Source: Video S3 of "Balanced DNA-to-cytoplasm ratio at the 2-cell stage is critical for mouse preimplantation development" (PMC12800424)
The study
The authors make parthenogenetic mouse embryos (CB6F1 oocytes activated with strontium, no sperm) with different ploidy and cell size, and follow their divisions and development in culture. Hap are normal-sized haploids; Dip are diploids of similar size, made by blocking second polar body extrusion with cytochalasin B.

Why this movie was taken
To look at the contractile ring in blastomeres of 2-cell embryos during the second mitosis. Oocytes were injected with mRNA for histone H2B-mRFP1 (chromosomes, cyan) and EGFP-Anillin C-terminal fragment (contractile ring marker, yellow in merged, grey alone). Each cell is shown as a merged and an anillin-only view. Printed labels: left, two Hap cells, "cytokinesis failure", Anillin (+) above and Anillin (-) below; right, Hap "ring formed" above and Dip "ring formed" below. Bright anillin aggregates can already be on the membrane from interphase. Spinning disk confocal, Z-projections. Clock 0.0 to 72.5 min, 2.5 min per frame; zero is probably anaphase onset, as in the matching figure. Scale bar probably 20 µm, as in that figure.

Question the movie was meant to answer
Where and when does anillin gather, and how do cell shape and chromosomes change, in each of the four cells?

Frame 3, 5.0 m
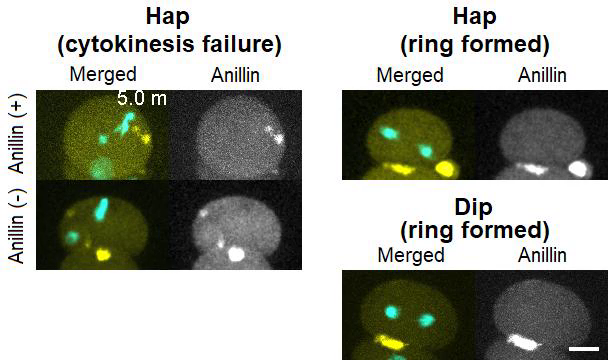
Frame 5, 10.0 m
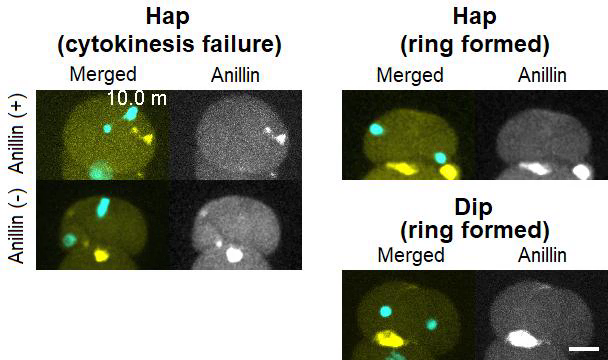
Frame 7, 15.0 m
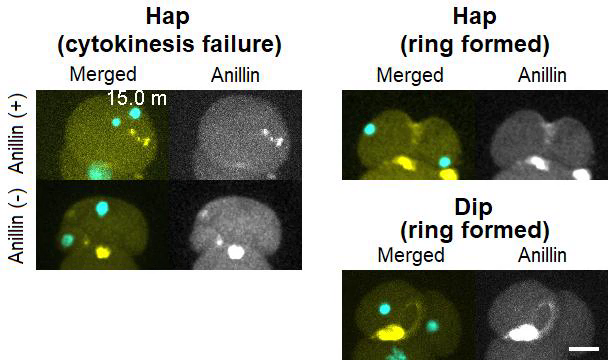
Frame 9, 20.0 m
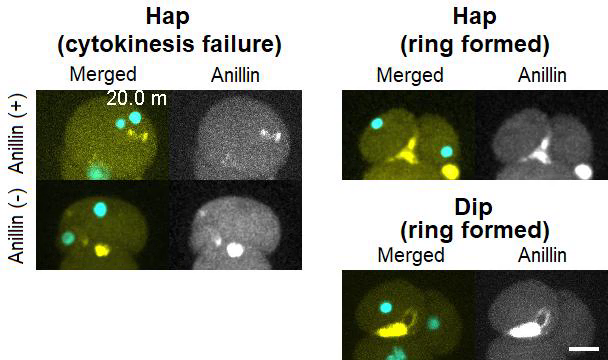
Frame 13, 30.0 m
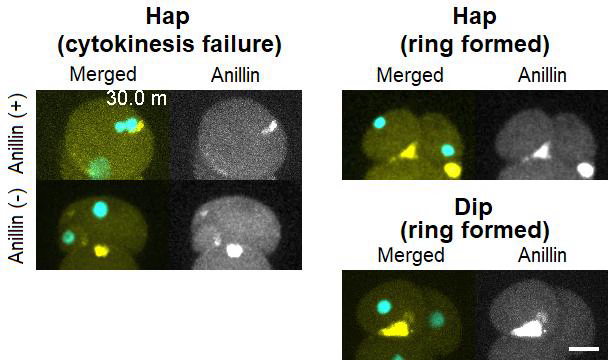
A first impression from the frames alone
Anillin gathers on schedule but far from the chromosomes. A patch emerges at 10-12.5 min, when the ring-forming cells recruit anillin, yet it lies more than 30 µm from the chromatin. It branches, peaks near 25 min and fades by 32.5 min without a furrow. The cell-cycle licence for cortical activation may therefore be intact while spatial instruction is lost. The cortex farthest from the chromosomes could respond because inhibition by asters or chromatin is weakest there. The sister cell's cortex could also carry the signal.

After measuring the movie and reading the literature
Anillin gathers opposite the chromosomes in failed division
In one haploid mouse embryo cell that failed to divide, a division-machinery marker appeared at about the usual time but on the side facing away from the displaced chromosomes; a second failed cell briefly buckled on its far side too, but two other failed cells with off-centre chromosomes showed no such response.

What could not be tested comes first. These cells carry no spindle or RhoA probe, there is no isolated blastomere, and only one movie shows anillin. Cause is untested.

The cell labelled Hap Anillin (+) splits its off-centre chromosomes unequally, and the two masses then drift together at the upper right. A new anillin patch appears across the cell: undetected to 7.5 min, present from 10 min, branched at 17.5-25 min, nearly gone at 32.5 min. A control zone stays empty and a second detector agrees. Onset is close to that of the ring-forming cells, 7.5-12.5 min, within the looseness of a zero set by first chromosome displacement.

The patch lies 150-155 degrees from the chromatin at onset and 171-177 degrees later. The centroid is 33-40 um away, but the nearest chromatin only 24-26 um at first. From 35 min the signal returns on the same arc and ends over 2.7 times brighter, so the first reader's ending was premature. That late phase may be ordinary contact aggregation. A small spot present earlier also brightens, at about 105 degrees.

Does it repeat? In mmc2 a segregation-failure Hap cell, its chromatin displaced towards the contact, has a smooth free outline, then notches at 156-179 and 116-128 degrees from chromatin, then a smooth outline again. This weakens contact as the only cue, though only the free arc was traced. Two cells speak against a rule: Anillin (-), with chromatin far off-centre, has no detected new patch outside its masked aggregates, and the monopolar-like cell in mmc3 shows no far-side notch at 15-minute sampling. That is 2 of 4 one-sided failed cells, and 1 of 2 with anillin. A cell that segregated its chromosomes furrows between them.

My reading is polarised cortical activation after failed, one-sided anaphase in some cells, about 40%; contact guidance is 25% and random placement 15%. Aster or chromatin inhibition is inference.

The source paper shows this patch with arrows in Figure 3E and reports anillin with membrane deformation at one or two sites in 61.9% of failed haploid blastomeres. Figure 2D arrows the mmc2 notches. In the passages read it does not analyse position. Polarised furrowing in monopolar cells is established in HeLa, and aster-free furrow sites in Dictyostelium. What is left as new is the position and two-phase timing in one cell, with one partial parallel. Measuring the angle in the authors' other Anillin (+) cells would test it.

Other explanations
(1) Contact-guided accumulation regardless of chromatin (25%). For: the patch lies where the sister overlaps; the other three cells carry aggregates at contacts. Against: mmc2 notches are on free cortex, though only the free arc could be traced; this cell's own old aggregate is on the opposite side.
(2) Random or one-sided furrowing with no rule (15%). For: 2 of 4 cells negative, the extra spot at about 105 deg, the second mmc2 notch at 116-128 deg. Against: the main sites in both positive cells are beyond 150 deg.
(3) Misplaced equatorial furrow of a bent or asymmetric spindle (12%). For: chromatin did split into unequal masses. Against: the patch is about 135 deg from the 10-min axis vector (inference).
(4) Signal of the interphase sister (6%). For: its blurred nucleus underlies the patch. Against: onset matches this cell's anaphase, and the signal follows the mitotic cell's arc. Not excluded.
(5) Noise, focus, bleaching or display (2%). Against: empty control zone, two detectors, authors' arrows.
Separate question, compatible with any: the bright phase from 35 min may be ordinary post-mitotic aggregate growth (about 40%). For: near loss at 32.5 min and compact regrowth; the Dip contact gains strands at 35-45 min. Against: same arc; the authors' arrows treat it as one series.

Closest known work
PMC12800424 (source, opened in part): same patch and same mmc2 notches shown; geometry not analysed in the passages read.
Nearest outside it: PMC3672163 (opened in part), HeLa forced into monopolar cytokinesis, Aurora B/MKlp2 in a gap between the ends of polarised monopolar spindles and a furrowing cortical cap. Same: contractile cortex polarised relative to a one-sided spindle. Differs: drug-induced, human cells, spindle seen.
PMC9016623 (opened in part): multinucleate Dictyostelium, unilateral and branching furrows start in aster-free spaces. Same logic; other organism and proteins.
PMC9799973 (opened in part): C. elegans, centrosome-derived AIR-1 locally inhibits cortical ECT-2. Possible mechanism only.
PMC8448345 (opened in part): mouse oocyte anaphase II, RhoA/ECT2/anillin on cortex facing the central spindle. Normal placement.
PMC5484709 (opened in part): human haploid parthenotes, failed cytokinesis with RhoA or p-MRLC absent in many. Absence, not misplacement.
PMC7401816 (abstract only): dynein-mediated polar relaxation.
Left as new: the far-side position and two-phase time course in one mouse blastomere, with one partial parallel.

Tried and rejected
Noise: rejected. 'Fades by 32.5 min' as the end: rejected, it regrows. '>30 um' at onset: centroid only. A general rule for failed Hap cells: rejected, 2 of 4 one-sided cells negative and a cell that segregated furrows between its masses. Contact as sole cue: weakened. Rigid rotation of old aggregates: rejected, opposite senses.
Failed tests: the call-14 style threshold moved to the Anillin (-) and Hap ring panels gave many false regions and is not used, nor is its mmc2 part, which was not printed. A first baseline test missed the known patch because the mask covered too little of the cell, so its negatives are void; repaired in a check, where the patch is found. A contour plot crashed, redone in a check. First-round hand-read notch angles (180 and 122 deg) are replaced by a check.

